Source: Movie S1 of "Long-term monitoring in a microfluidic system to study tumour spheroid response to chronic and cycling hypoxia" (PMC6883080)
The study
The authors grow MCF-7 human breast tumour spheroids in alginate-shelled hydrogel beads containing collagen I and Matrigel, hold them in C-shaped traps in a microfluidic chip at 37 °C, and control the oxygen supplied while imaging them.

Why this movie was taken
To follow spheroids through repeated oxygen changes. Right: brightfield time-lapse of four example spheroids, with no fluorescent marker; the white outline is the automatic segmentation. The top right spheroid is outside its alginate shell; the other three are inside shells. Left: segmented area of each spheroid as % of initial (purple, black, blue, green; which line belongs to which spheroid is not stated), and oxygen supplied to the chip (red, right axis). The red trace steps through 0%, about 3% and about 10%, roughly 2 h each; all gases contain 5% CO2. The time axis runs from 0 to about 31 h; 179 frames, so about 10 min apart if evenly spaced. No scale bar is visible.

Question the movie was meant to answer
Does the size or shape of the spheroids change over time, and does any change relate to the oxygen level?

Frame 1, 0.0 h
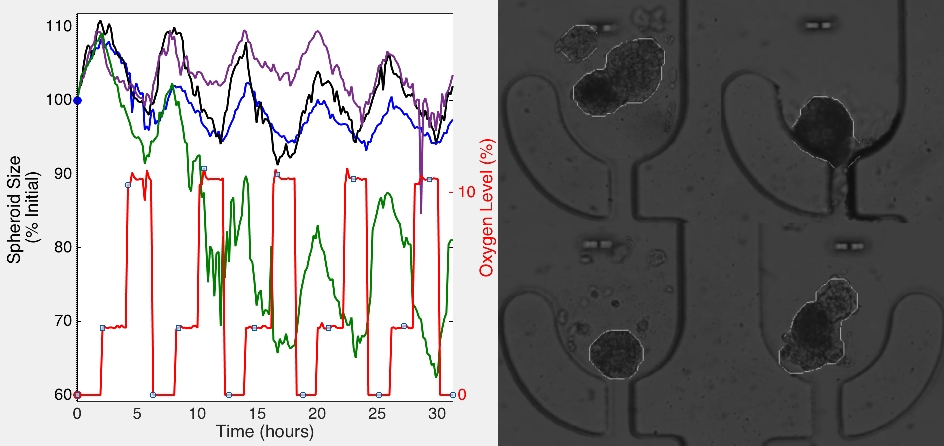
Each spheroid is a small tissue of MCF-7 breast cancer cells. In other work these epithelial cells hold together through E-cadherin junctions, while their contractile actomyosin cortex pulls the aggregate compact. Oxygen diffuses in from the medium and is consumed by respiring mitochondria, so inner cells normally receive less than outer ones. When it runs short, cells rely more on glycolysis and, over hours, HIF-driven gene expression. The experiment asks whether repeated swings in oxygen also change the size of the whole tissue. Projected area could change through cell swelling, altered contractility or adhesion, spreading, or cell loss, and brightfield alone cannot separate these.

At this starting point the supply is at 0% and each spheroid's area is defined as 100%. The aggregates already differ: two are compact and rounded, including the unshelled one, while the others are lobed, probably from incomplete fusion or uneven growth. One lobed aggregate has a separate small cluster outlined beside it, and loose cells lie near some spheroids. Dark regions indicate thick, dense tissue, not necessarily necrosis.

The pre-drawn traces preview the response: area rises during 0% periods and falls after oxygen returns, with one spheroid also losing area overall. The images must show what lies behind this.

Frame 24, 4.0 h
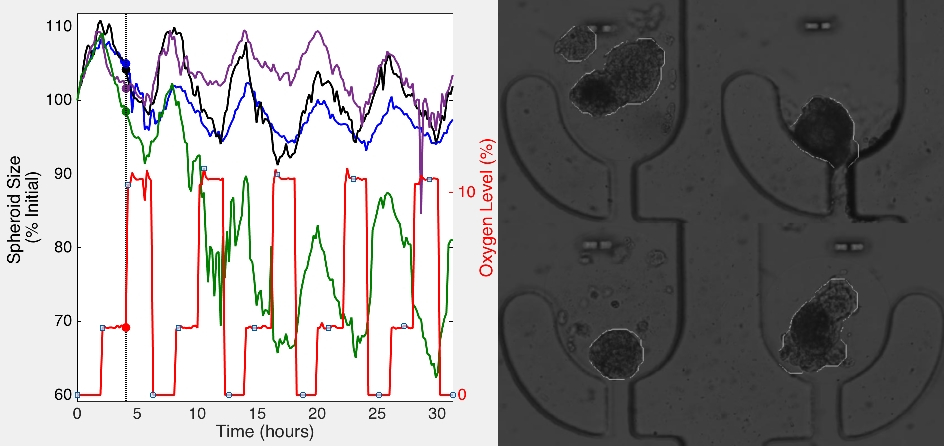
The spheroids expand under anoxia and then shrink once oxygen partly returns. All four traces climb to about 109–111% around 2 h at 0%. After the step to 3% they turn downward, one still near its peak at 2.6 h, and reach roughly 98–105% by 4.0 h. The unshelled spheroid's dark body itself enlarges by about 13% and returns to its starting size, so the change is in the tissue and not only in the loosely drawn outline. Reversal this fast argues against proliferation, and the aggregates keep their lobes with no obvious shedding, so wholesale cell loss is also unlikely.

Cell swelling is a plausible cause: in other cells and tissue slices, blocking energy metabolism makes cells take up ions and water [PMC4383472]. Weakened actomyosin tension could also let the tissue relax. Mitochondria in another human cell line respire at half their maximum near 0.05–0.12 kPa oxygen [PMC7072730], so 3% could be enough to restore ATP in the outer layers. The alginate shell is not required for the response. One cycle without a pre-anoxia baseline cannot yet exclude a start-up effect.

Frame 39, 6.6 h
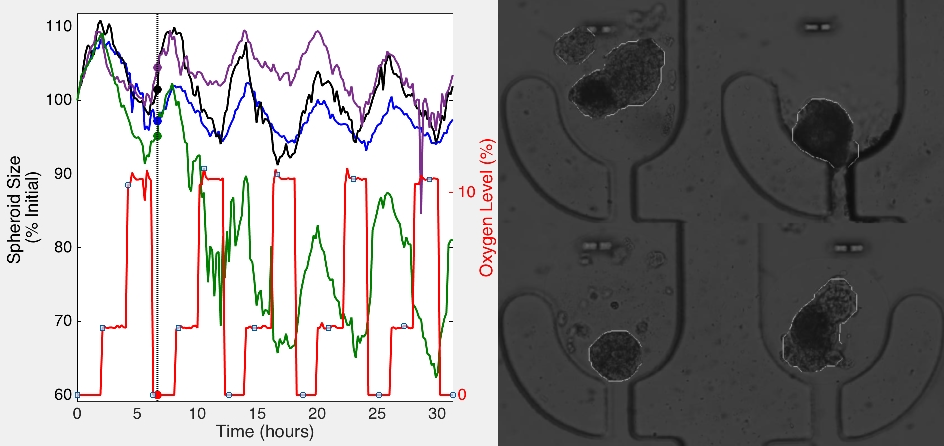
The spheroids keep compacting while oxygen is at about 10%, then begin to expand again around the return to anoxia. By 5.7 h the four areas have fallen to roughly 92–101%, but the step from 3% to 10% brings no consistent acceleration and one trace is nearly flat. This fits the idea that 3% already supports much of the recovery, although a slow response that was still finishing would look similar.

By 6.6 h, with supply at 0%, three areas have risen by about 3% from their 5.7 h values; the fourth stays within its own flicker. This second rise weakens the start-up explanation. Some traces turn up slightly before the recorded drop, so the exact lag is unresolved.

The aggregates keep their overall shapes, favouring small, distributed changes, probably in cell volume or cortical tension, over migration or break-up. The outline of the single-outline lobed spheroid, which had enclosed some empty space beside its lower lobe, now fits more tightly and clips a marginal cluster, so any early swelling of this tissue may be hidden.

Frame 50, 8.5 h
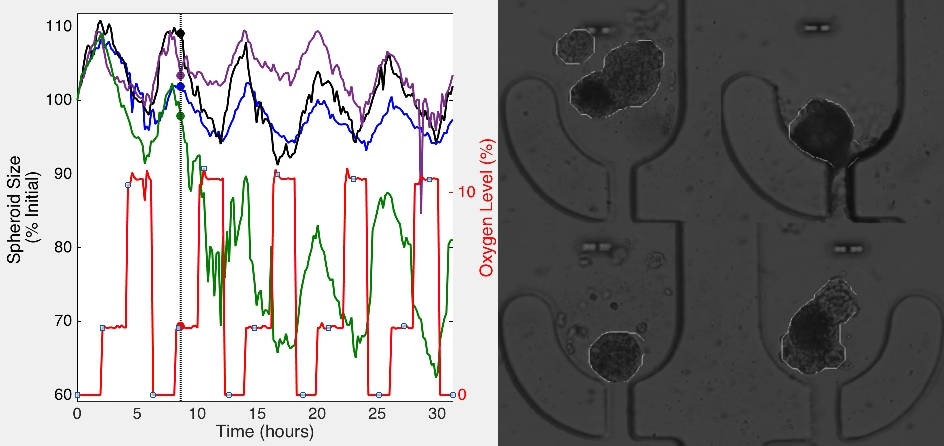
The spheroids swell through a second anoxic period, and the return to 3% oxygen ends it, though not in step. At 0% all four areas climb, by about 5–8% from 6.6 h. One levels off near 109% by 7.3 h, so its expansion may be self-limiting. After the step to 3% near 8.1 h, two fall within half an hour, one having already eased from its peak, while the other two hold their plateaus. Different thickness or oxygen demand could stagger the recovery.

Two spheroids regain about 109%, but the others peak near 102%, below their first maxima. Their rises of roughly 6% and 10% start from lower troughs, suggesting a slow net compaction beneath a still-working reversible response. No break-up is visible, so a reversible change in cell volume or cortical tension remains the likelier basis. The lobed spheroid's outline now takes in the marginal cluster omitted earlier, so part of its apparent growth may be segmentation.

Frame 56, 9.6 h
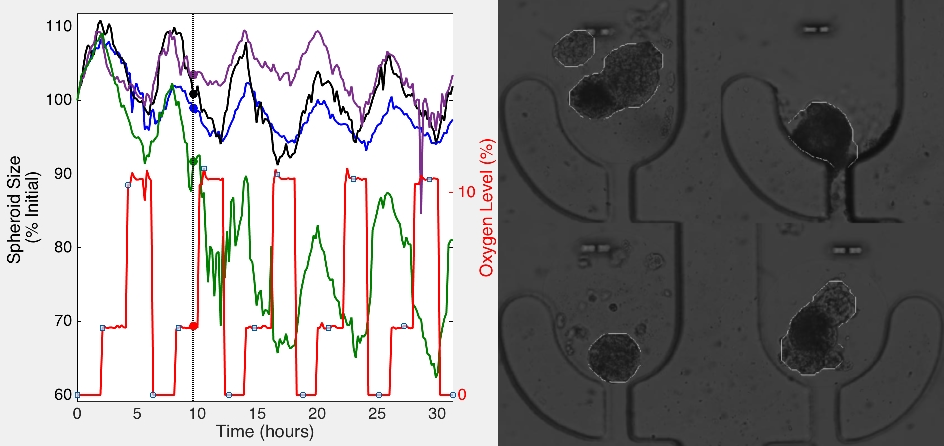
The spheroids are compacting again, and this phase happens entirely at 3% oxygen, before the step to 10%. The two that had held their plateaus now shrink, one from about 109% to 101% and the other more gently from 102% to 99%. This strengthens the idea that 3% restores enough respiration to begin reversing the anoxic swelling, probably by supporting ion pumping or cortical tension; neither is measured here. The spheroid that had already eased from its peak wavers and ends near where it began, around 103%, so recovery differs between tissues.

The fourth falls from 98% to about 88%, then regains roughly 4% between consecutive frames. The unshelled spheroid is the likely match: its dense body shrinks smoothly by about 12% over this hour, while its outline ends by taking in a pale margin beside the trap wall. The fall is therefore probably real, and only the abrupt regain is segmentation. Rounded, cell-like bodies become more evident between this spheroid and the trap wall, so loss of some loose cells could add to compaction. The shelled aggregates stay intact, with no visible shedding.

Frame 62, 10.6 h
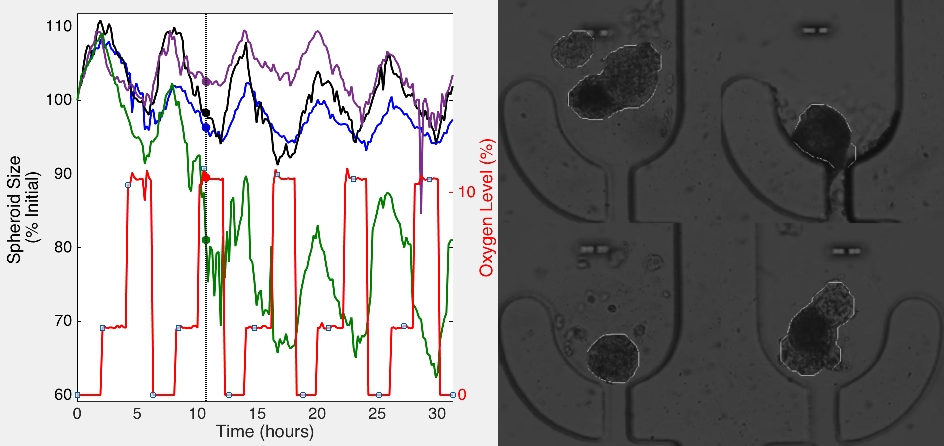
Most of the spheroids compact slightly further as supply rises from 3% to about 10% near 10.1 h. Two areas barely change beforehand, then ease to about 98% and 96%, with most of the loss falling just after the step. The extra oxygen may help deeper cells restore ion pumping or contractility, but a late 3% response or a small optical shift at gas switching could look the same. The third stays near 102–104%, with a change close to its flicker, so the tissues do not all need or use the added oxygen alike.

The fourth area holds near 92%, then falls in two abrupt drops to about 81%. Water loss or contraction throughout a tissue should be smoother, and the last drop comes as the unshelled spheroid's outline sheds the pale margin beside the trap wall. Its dense body meanwhile shrinks gradually, by about 8%. The steps are therefore segmentation, but much of the loss beneath them is probably real, whether by compaction or by detachment of marginal cells.

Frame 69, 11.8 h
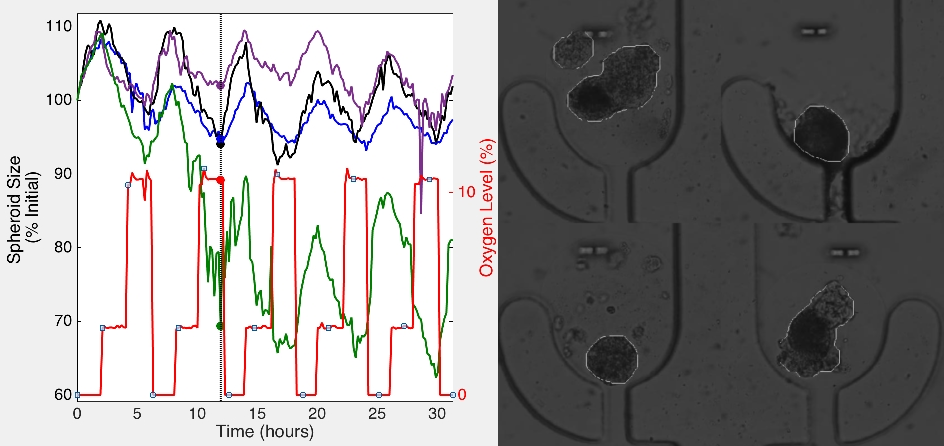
The spheroids finish this recovery phase with slow, uneven compaction at a steady 10% or so oxygen. One loses about 4% of its area, mostly in the later part of the interval, and another about 1–2%; both reach roughly 94%, below their first-cycle troughs. The third stays near 102%, above its own earlier low, so the tissues are not drifting in one common direction. Continued shrinkage long after the oxygen step suggests gradual volume recovery or cortical tightening, although slow remodelling or loss of a few cells could also contribute.

The fourth trace swings between about 73% and 80%, then drops from 79% to 69% between neighbouring frames while oxygen is unchanged. At that moment the unshelled spheroid's outline drops the loose material beside the trap neck and closes around its compact body. This strengthens its match to that trace and makes the plunge mainly a segmentation change, not sudden contraction or death. Beneath these swings, however, the dense body loses about 6% over the interval and is now more than a quarter smaller than at 8 h, so this tissue has slowly compacted or lost cells.

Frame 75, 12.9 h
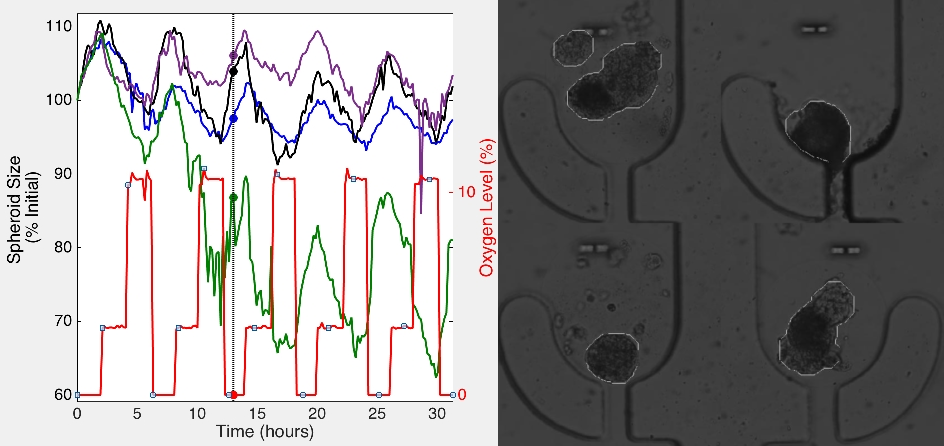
The spheroids swell again within minutes of losing oxygen, their third such response. Supply falls to 0% near 12.1 h, and by 12.9 h one area has climbed from 94% to 104%, another from 102% to 106% and a third from 95% to about 98%. The fastest, the compact round spheroid in its shell, had gained 2% just before the recorded drop, so exact lag remains uncertain.

A rise this prompt fits a direct energy effect, probably impaired ion pumping with water uptake or slackening cortical tension, better than slower HIF-driven gene expression. If the fastest spheroid expanded equally in all directions, its volume would have grown by about 16%. The tissues therefore remain responsive after two cycles, though to different degrees.

The fourth trace jumps from 69% to 87% with reversals, largely because the unshelled spheroid's outline again takes in a pale margin beside its compact body. The dense body itself enlarges by about a tenth, so real swelling lies beneath the jumps.

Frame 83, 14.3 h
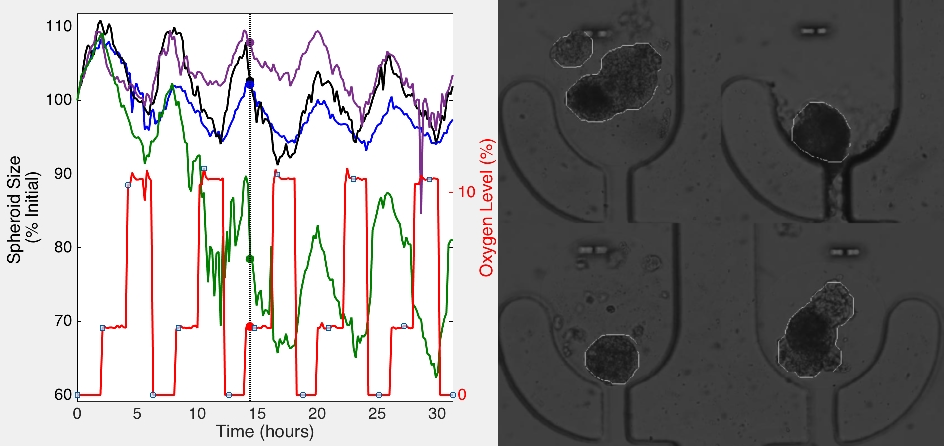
The spheroids near the limit of their anoxic swelling, then begin to reverse once 3% oxygen returns near 14.0 h. The fastest had gained about 10% by 12.9 h but adds only another 4%, peaking near 108%. Such slowing would fit swelling opposed by cell volume regulation, remaining cortical tension or the surrounding matrix. It then falls to about 103% within roughly half an hour of reoxygenation, so its restoring process acts quickly, probably through recovered ion pumping or contractility.

The other two shelled tissues lag: one reaches 102% just after the step and holds, while another eases from about 109% to 108%, little more than its flicker. These three maxima nearly match those of the second cycle, which weakens my earlier suggestion of steady net compaction for them: the reversible response is largely preserved.

The fourth trace drops from 88% to 78% as the unshelled spheroid's outline sheds an extension into the trap neck. Its dense body also shrinks by about 7% within half an hour of reoxygenation, so part of the fall is real. That body had peaked near 90% of its starting area, against about 107% in the second cycle, so this tissue alone is getting smaller from cycle to cycle.

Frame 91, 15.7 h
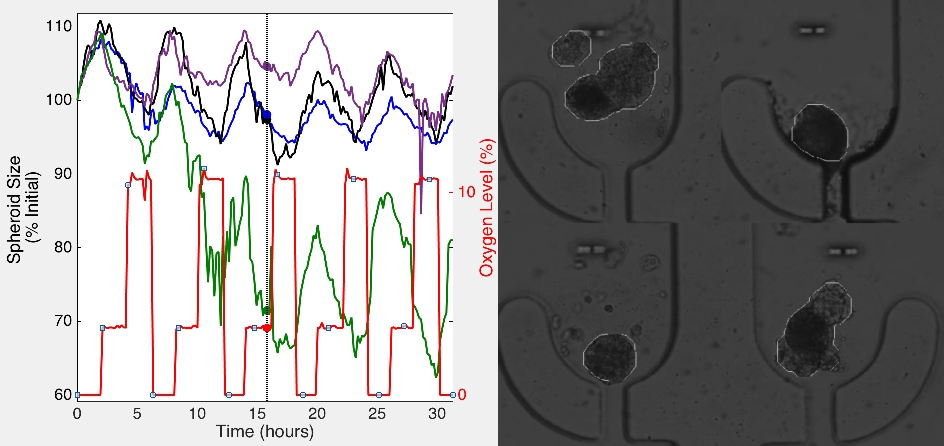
The spheroids now all compact under steady 3% oxygen, and most of the loss comes early. The fastest falls from about 103% to 97% by 14.8 h, then wavers between 97% and 100%. Another drops from 102% to 99% and creeps to 98%, while a third eases from 108% to about 105% and nearly levels off. The lag noted at 14.3 h was therefore short.

An early fall followed by slower change could mean that outer cells quickly regain ion pumping or cortical tension. Oxygen should diffuse through small tissues within minutes, so a slower remainder would more likely reflect consumption keeping inner cells short of oxygen, or gradual volume regulation and cortical remodelling. These frames cannot separate those.

The fourth trace falls from 78% to about 71%. The unshelled spheroid's dense body shrinks in parallel, by about a tenth, so most of this loss is real compaction even though the outline also rounds up slightly beside the trap neck. The lobed aggregates keep their arrangement, without visible break-up.

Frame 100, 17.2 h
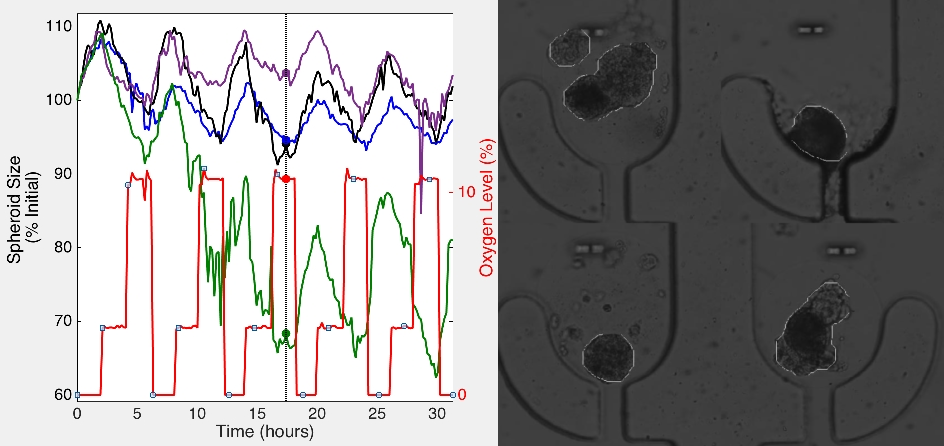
The spheroids finish compacting as supply steps from 3% to about 10% oxygen near 16.1 h, then largely settle. One falls from about 97% to 91–92% by 16.6 h, fastest around the step, so its deeper cells may have been short of oxygen at 3% and now regain ion pumping or contractility. The descent began before the step, however, and a shift at gas switching remains possible. Another eases smoothly from 98% to about 94–95%, while the third changes by little more than its flicker, near 104%.

The first then regains 2–3% while oxygen stays high, so compaction has reached a limit, although a rise this small could be noise. Its successive troughs, near 98%, 94% and 91%, revive slow net compaction for this one tissue, which I had discounted at 14.3 h from the peaks.

The fourth trace leaps to 80% at 16.0 h, then drops to 67%, as the unshelled spheroid's outline briefly takes in the trap neck. Its intact dense body confirms a segmentation error.

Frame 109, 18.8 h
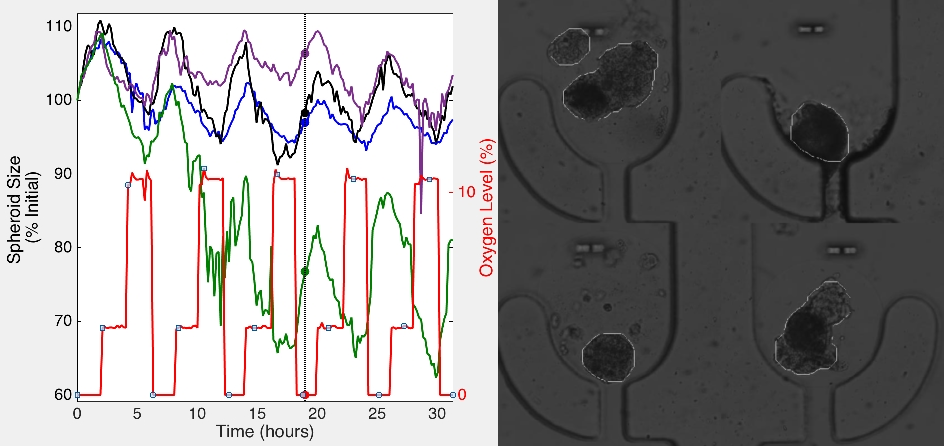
The spheroids swell again as oxygen is withdrawn, their fourth such response. Supply reaches 0% by about 18.1 h, and by 18.8 h the fastest tissue has grown from roughly 92–93% to 98%, another from 102–103% to 106%, and the third more slowly from 94% to 97%, with none yet levelling off. The 2–3% regain I read at 17.2 h as a limit to compaction largely fell back before the drop, so it was probably noise. Repeated prompt reversal means the cells retain their fast response, still best explained by impaired ion pumping with water uptake or by slackening cortical tension.

The fourth area also rises, from about 67% to 77%, steadily rather than in jumps. The unshelled spheroid's dense body grows by about 13% and fills more of the trap, nearly matching the trace's gain of about 15% over its trough. This rise is therefore mostly real swelling, with only a little added as the outline squares off toward the trap neck.

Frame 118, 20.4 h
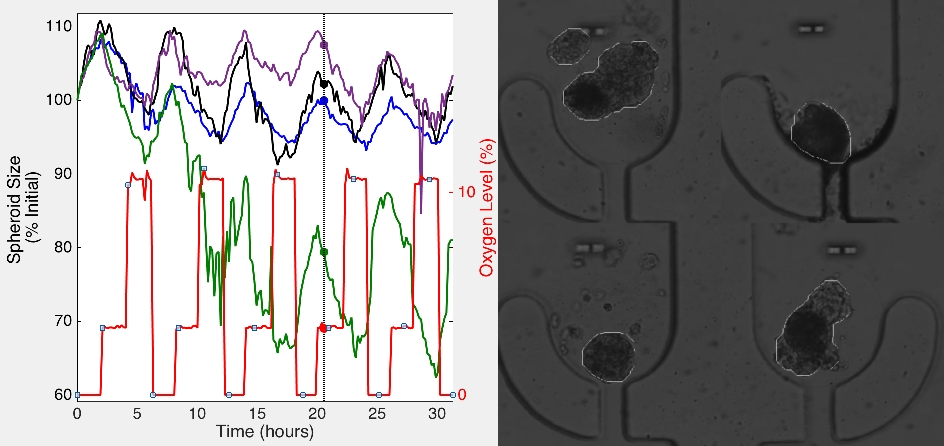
The spheroids swell until oxygen returns, and three then reverse within about 20 minutes of the step to 3% near 20.0 h. Between 18.8 and 19.9 h, the areas rise from about 98% to 104%, 106% to 109% and 97% to 100%, without a clear plateau. That weakens the idea of self-limiting swelling: here the returning oxygen, rather than a ceiling, probably ends it, by restoring ATP for ion pumping or cortical tension in the outer cells. By 20.4 h the first two have fallen to about 102% and 107.5%, while the third holds near 100%, repeating its earlier lag.

The fastest tissue peaks lower than before (108% last cycle), but its rise of about 12 points from the 91–92% trough is nearly as large. It probably responds normally from a smaller baseline.

The fourth area rises from 77% to 83%, then falls to 79%. The unshelled spheroid's dense body follows the same course, gaining about 8% and then giving it back, so this swelling and shrinkage is real and needs no alginate shell.

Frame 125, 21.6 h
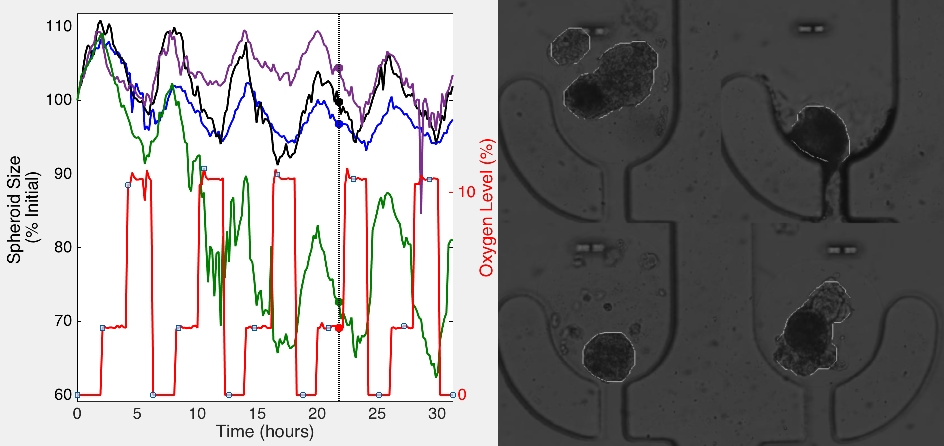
The spheroids continue compacting at a steady 3% oxygen, with no help from the 10% step. Between 20.4 and 21.6 h, three areas fall from about 107.5% to 104%, 102% to 100% and 100% to 97%. This again suggests that 3% supports enough respiration to reverse much of the anoxic swelling, probably through ion pumping or cortical tension.

The order of recovery has changed, however. The tissue that usually falls fastest stalls near 102% until about 20.9 h before dropping, whereas the one that lagged now shrinks smoothly from the start. My earlier idea that thickness or oxygen demand sets each tissue's delay therefore looks too simple; noise in the outlines may contribute.

The fourth area declines gradually from 79% to about 72.5%, consistent with some real compaction of the unshelled spheroid. Its dark body now appears to taper toward the trap neck, partly beyond the outline, so deformation into the neck or omitted tissue could exaggerate the loss.

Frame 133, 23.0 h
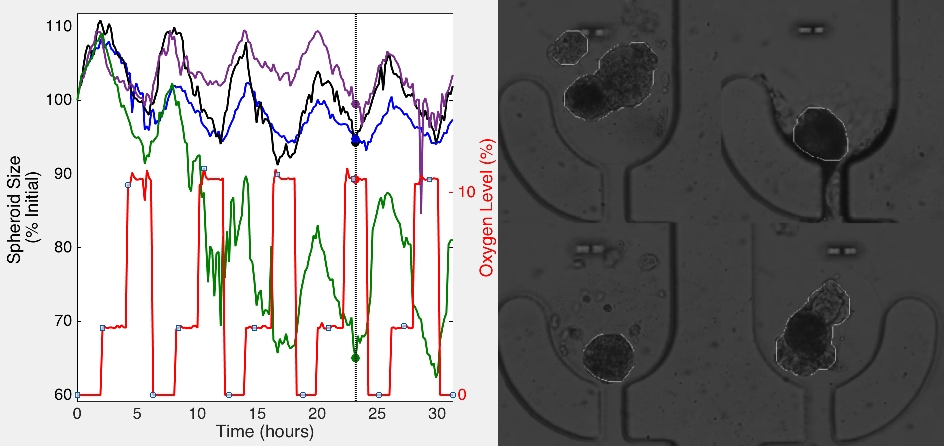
The spheroids compact in two stages, with a second loss after oxygen reaches about 10% near 22.1 h. Three areas nearly stall around the step. From about 22.5 h the usually fastest tissue falls from 97% to 94%, the unshelled one from about 69.5% to 65%, and another eases from 96% to just under 95%. A delay of roughly 20 minutes makes an optical shift at gas switching less likely. It suggests that deeper cells, probably still short of oxygen at 3%, resume ion pumping or regain cortical tension.

The remaining tissue shrinks by about 3 points up to the step, from 104% to 101%, then by about 2 more to 99.5%, below the 102–104% it held in the last two high-oxygen phases. The fastest tissue's low is now near 94%, above the previous 91%, which weakens my 17.2 h suggestion of progressive compaction.

The unshelled spheroid's dense body now looks rounder and less drawn into the trap neck, consistent with real compaction, though its outline still excludes material there.

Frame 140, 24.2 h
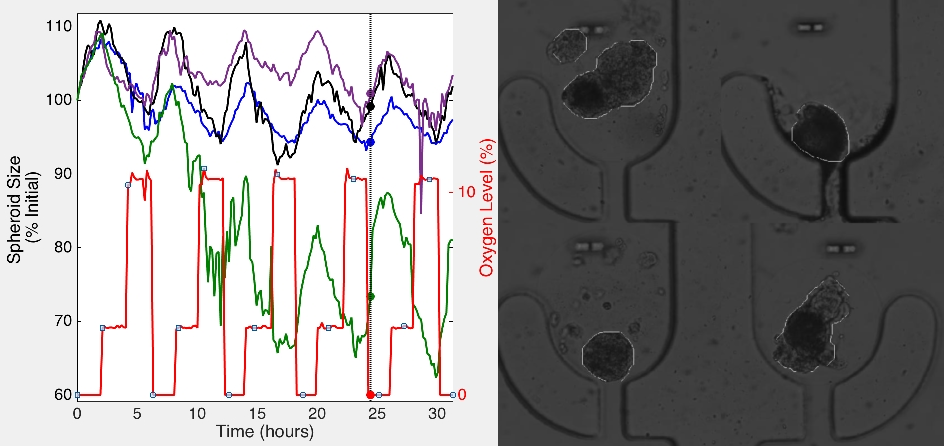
One spheroid begins re-expanding while oxygen is still about 10%, so oxygen loss cannot explain its whole rise. The usually fastest tissue climbs in small steps from 94–95% at 23.0 h to about 98% by 23.9 h, before supply drops to 0% near 24.0 h, then reaches 99%. Unlike the brief regain at 17.2 h, this one holds. Volume regulation rebounding after shrinkage or relaxing cortical tension could contribute, as could outline drift or a mismatch between recorded and local oxygen. Describing every rise as a prompt answer to anoxia was therefore too simple.

The other shelled tissues differ: one stays near 94–95% apart from a brief dip, showing no anoxic swelling yet. Another hovers near 99%, apart from a one-frame dip to about 96% when the outline of its small satellite cluster draws in, then reaches 101% around the drop.

The unshelled spheroid holds near 67–68% before anoxia, then gains about 5 points in two frames. Its dense body enlarges by a similar proportion, about 6%, so this early rise is probably mostly real swelling.

